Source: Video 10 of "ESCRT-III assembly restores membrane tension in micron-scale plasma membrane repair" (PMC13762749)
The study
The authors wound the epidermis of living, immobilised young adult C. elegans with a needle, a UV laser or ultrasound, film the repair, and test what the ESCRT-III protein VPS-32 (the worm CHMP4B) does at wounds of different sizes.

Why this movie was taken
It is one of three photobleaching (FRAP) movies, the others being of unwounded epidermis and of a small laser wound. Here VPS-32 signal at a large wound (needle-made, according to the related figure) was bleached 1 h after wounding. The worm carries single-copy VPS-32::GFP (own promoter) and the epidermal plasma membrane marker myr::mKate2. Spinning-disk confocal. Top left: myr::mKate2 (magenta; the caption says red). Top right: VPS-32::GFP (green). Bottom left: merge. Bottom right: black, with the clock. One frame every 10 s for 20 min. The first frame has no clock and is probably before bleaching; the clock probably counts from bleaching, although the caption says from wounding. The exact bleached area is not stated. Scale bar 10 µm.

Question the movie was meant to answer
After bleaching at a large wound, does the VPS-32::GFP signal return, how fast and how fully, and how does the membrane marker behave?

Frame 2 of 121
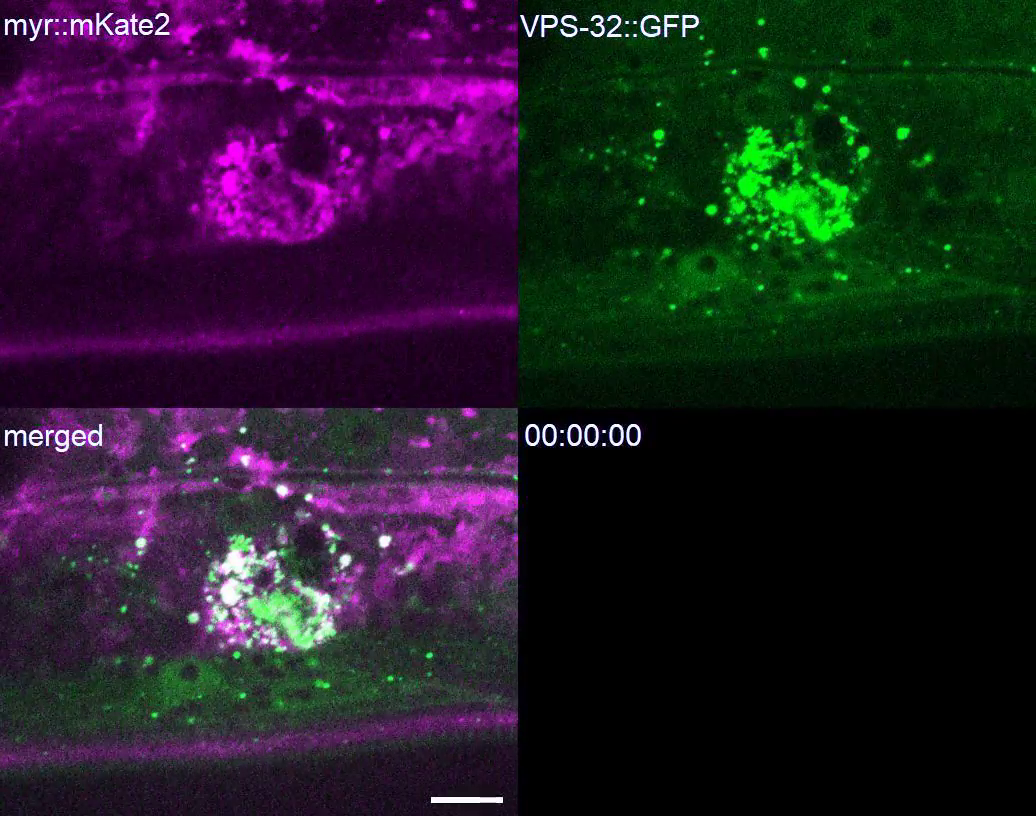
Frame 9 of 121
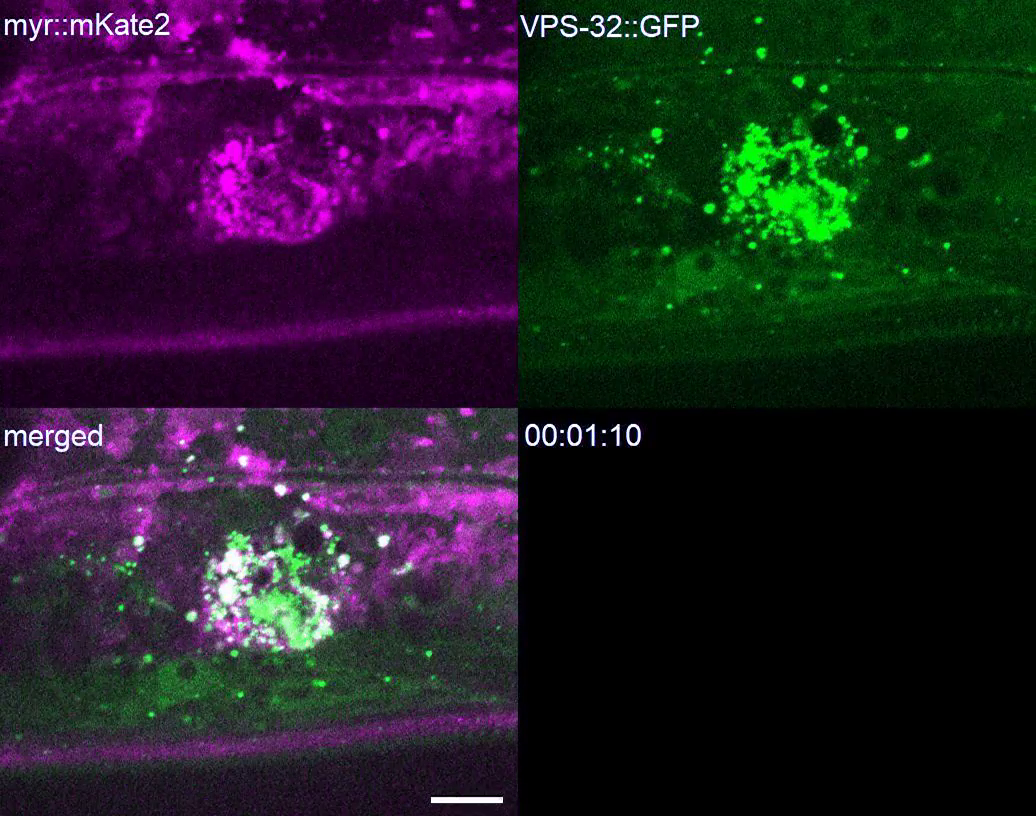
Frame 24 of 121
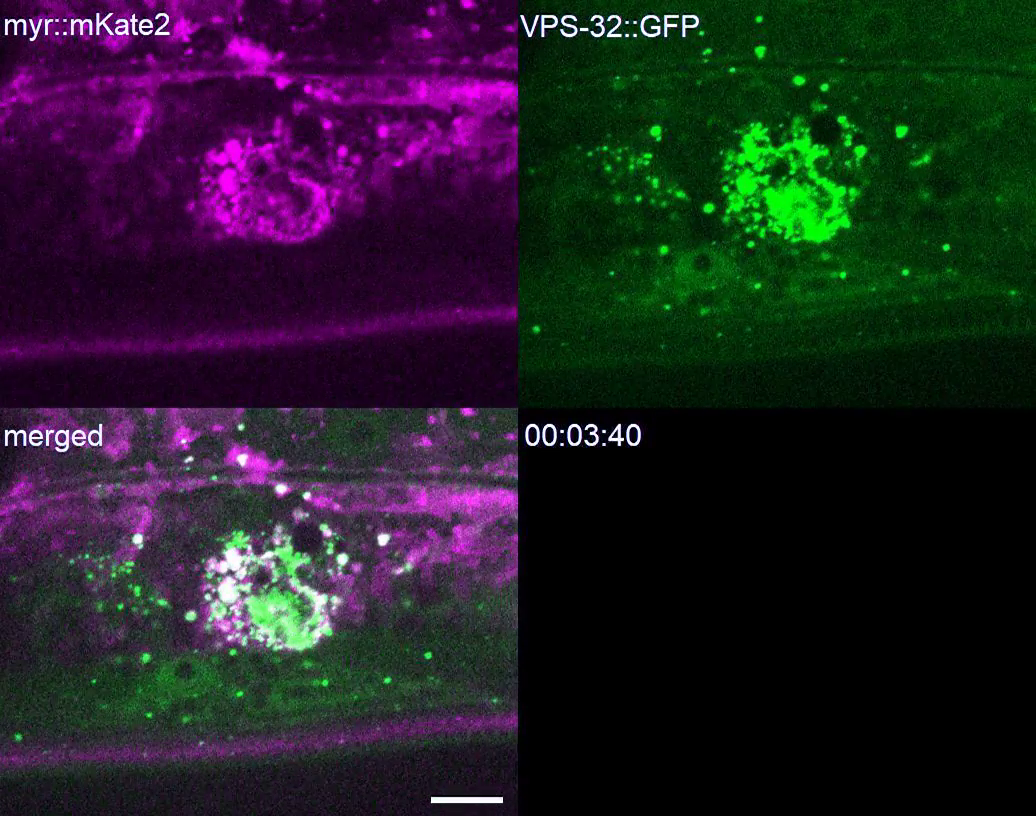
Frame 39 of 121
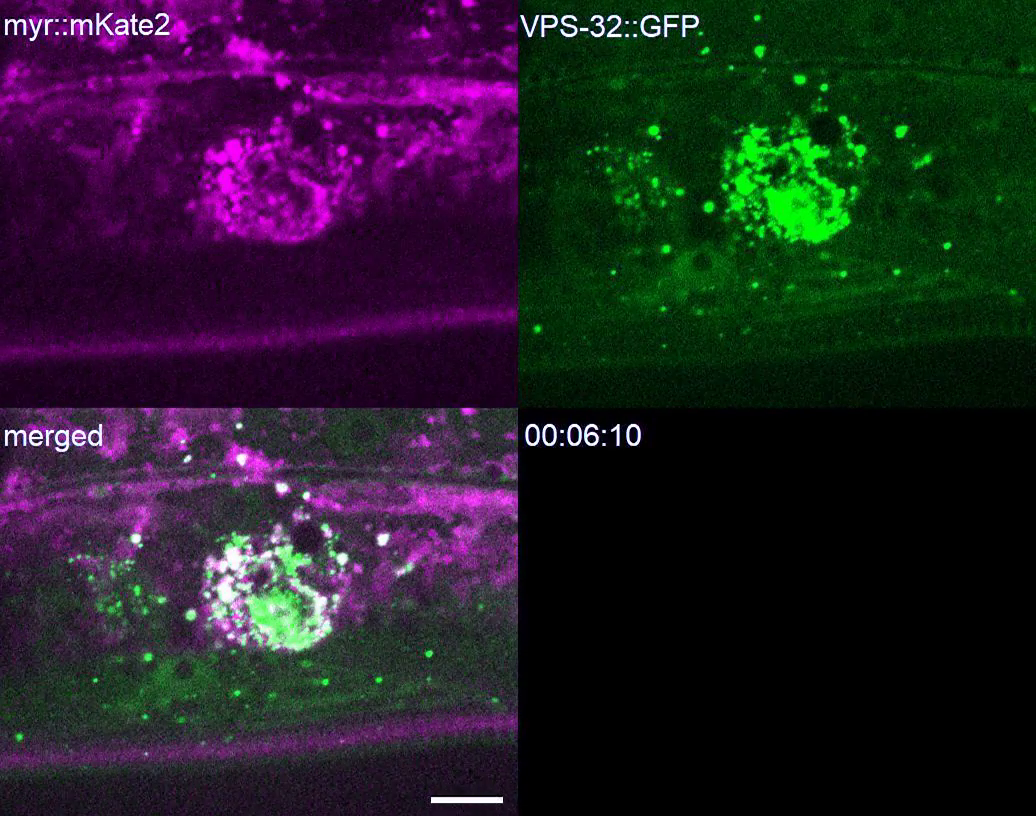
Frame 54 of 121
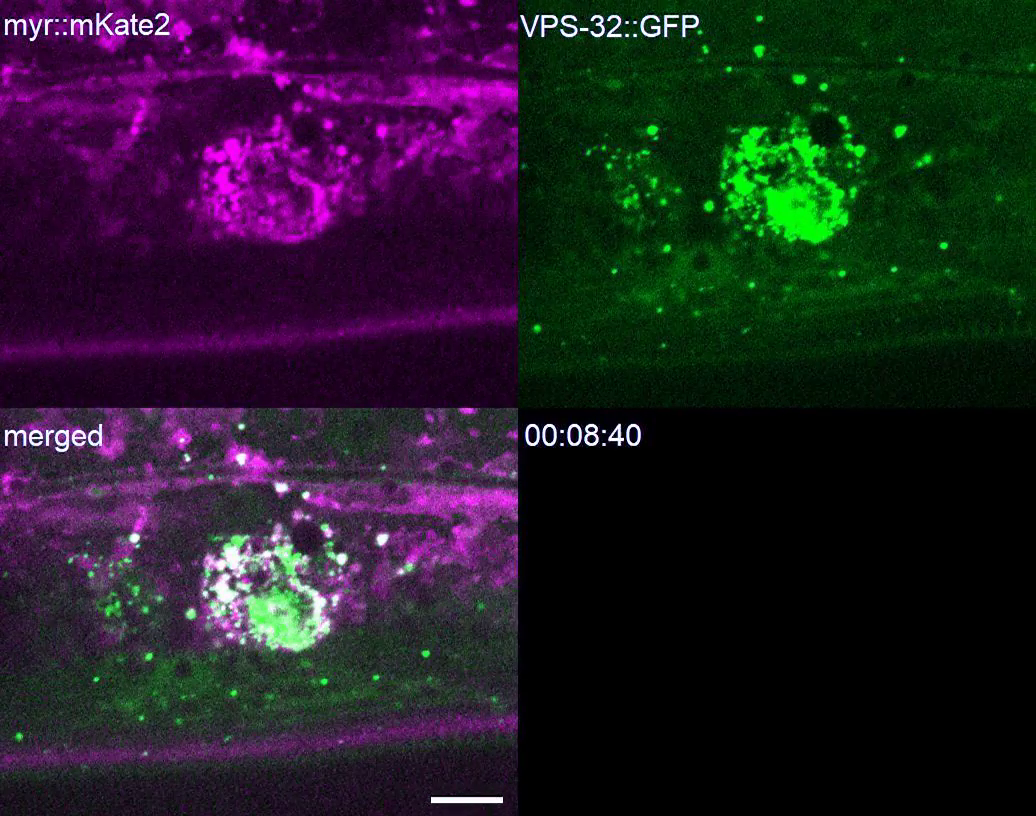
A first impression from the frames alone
VPS-32 reloads within about a minute onto a site whose membrane marker takes over ten minutes to return. VPS-32 clumps reappear in place by 10 s and reach about 45% of the lost display signal by 70 s. Myr::mKate2 in the same area is then at about 16% and needs until about 13:40 to reach half. A freely connected plasma membrane should refill faster, and earlier notes put the sister movies at about 30-40 s (unwounded) and 100 s (small wound). Inference: the membrane at a large wound may be a separated or tightly folded compartment, such as vesicles, stacked remnants or a domain with a diffusion barrier, while its cytosolic face stays open to VPS-32 exchange. VPS-32 itself might make the barrier.

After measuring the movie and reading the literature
Membrane marker returns slowly at one large wound
In the single large-wound movie, a bleached spot regained half of its membrane marker only after about 17 minutes, against about 1.5 minutes at one small wound and well under a minute in one unwounded skin cell, while part of the ESCRT-III signal came back in place within about a minute and then stopped.

The question is how membrane and ESCRT-III are supplied to a large wound one hour after injury. The tests that would settle the cause are missing: another large-wound movie, raw data, a fixed control, and membrane FRAP in vps-32 mutants. None can be run here.

What is seen is clear in one of one large-wound movie. Across a bleached area of about 55 µm2, myr::mKate2 regains 17% by 70 s and half only at about 17 min. VPS-32::GFP regains 40% by 70 s and then nearly stops. The rest of the patch stays constant, so fading, focus and drift do not explain it. In two of two control movies with similar bleach areas the membrane is fast: half in 30-40 s in unwounded epidermis and 80-100 s at a small wound, which regains about 90%.

The VPS-32 half of the claim is weaker. Green clumps are clipped in the display. In unclipped pixels VPS-32 leads clearly at 10-30 s, barely at 70 s, and ends at 24% against 55% for the membrane. Its fast phase, half-time 9-17 s, may include reversible photobleaching. The authors' group value at large wounds is about 20 min (n=8), not a minute. At the small wound the lead is slight and gone by 70 s.

The likeliest cause of slow membrane, at about even odds, is that wound membrane is folded, layered or partly vesicular and exchanges poorly with its surroundings. This is inferred. A continuous but thick membrane with a long path would look the same. A dip in the neighbouring ring and the lack of rim-first filling do not decide, because the small wound shows both. Closed membranes near a wound margin in the authors' tomogram are suggestive only. A barrier made by VPS-32 is untested; the cited precedent is CHMP2B in vitro.

The Fig. 3 H legend says both markers are plotted at large wounds, but the text discusses only VPS-32 there. The figure itself could not be opened. The same laboratory reported in 2023 that two phosphoinositide reporters recover poorly after bleaching at needle wounds one hour old, and concluded that lateral diffusion is not the supply. What remains new is a general membrane marker, the small-wound contrast and the simultaneous ESCRT-III signal, in single movies. It is a new case of a known kind, of modest interest.

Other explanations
1. Continuous, freely diffusing but thick membrane: more marker to replace and a longer path. About 25%; not separable here from 'tightly folded'.
2. Animal-to-animal or site variation (one bleached spot beside a dark round body that may limit access). About 10%; the n=8 curve in Fig. 3 H would settle it but could not be opened.
3. Saturation or bleach geometry as full cause. About 5%; areas are similar, but clipping biases the fractions, GFP most.
4. VPS-32 itself makes a diffusion barrier. About 10%; untested. The cited precedent is CHMP2B in vitro, not the CHMP4 family.
Separate, on the fast green phase: it may be partly reversible photobleaching (t1/2 9-17 s, in place, then flat; the bleach used 405 nm light). About 25-30% that this contributes substantially. It would weaken 'VPS-32 reloads' without affecting the slow membrane.
Also considered: bleach-made wound. A 405 nm FRAP laser can wound this epidermis, but the 1 unwounded control shows no VPS-32 build-up; about 3%. Slow return by vesicle delivery: possible contributor, but the unbleached patch does not grow.

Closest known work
Nearest: PMC10176212 (opened), Meng 2023, same laboratory. FRAP before and 1 h after needle wounding in the same epidermis: PH::GFP and mKate2::P4M at the wound periphery do not recover to unwounded levels (n=18-27), read as not supplied by lateral diffusion. Same: tissue, time, method, poor recovery at large wounds. Left as new: a general myristoylated membrane marker, a small-wound contrast, and simultaneous ESCRT-III, all in single movies here.
PMC13374510 (opened): suggests CHMP2B's barrier activity might isolate damaged lipids at repair sites; human cells, no FRAP passage found.
PMC8033747 (opened): CHMP2B networks in vitro; cites the neck barrier of De Franceschi et al. (that paper not opened).
PMC5031802 (opened): FLIP and tracking in muscle show dysferlin arriving from adjacent membrane; another system and protein.
PMC7043892 (opened): 405 nm wounds in worm epidermis and membrane reorganisation; no recovery assay found.

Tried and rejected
Drift and fade as cause: rejected. Mismatched bleach area: rejected. Clipping: rejected as cause of the slow membrane, accepted as bias on the GFP fractions and on how long GFP leads. Rim-to-centre front and neighbour-ring dip: uninformative, since the small wound behaves alike. VPS-32 at 70 s as predictor of where membrane returns: partial correlation 0.29 in the large wound, -0.12 in the small one; not claimed. My earlier statement that the VPS-32-first order is general is narrowed: at the small wound it is gone by 70 s. Registration failed on the unwounded movie, so only its first frames, unregistered, were used. Small-wound GFP is dim and its clump moves, so its late values (32-41% at the end) are not trusted; taken at face value they disagree with the paper's complete recovery.

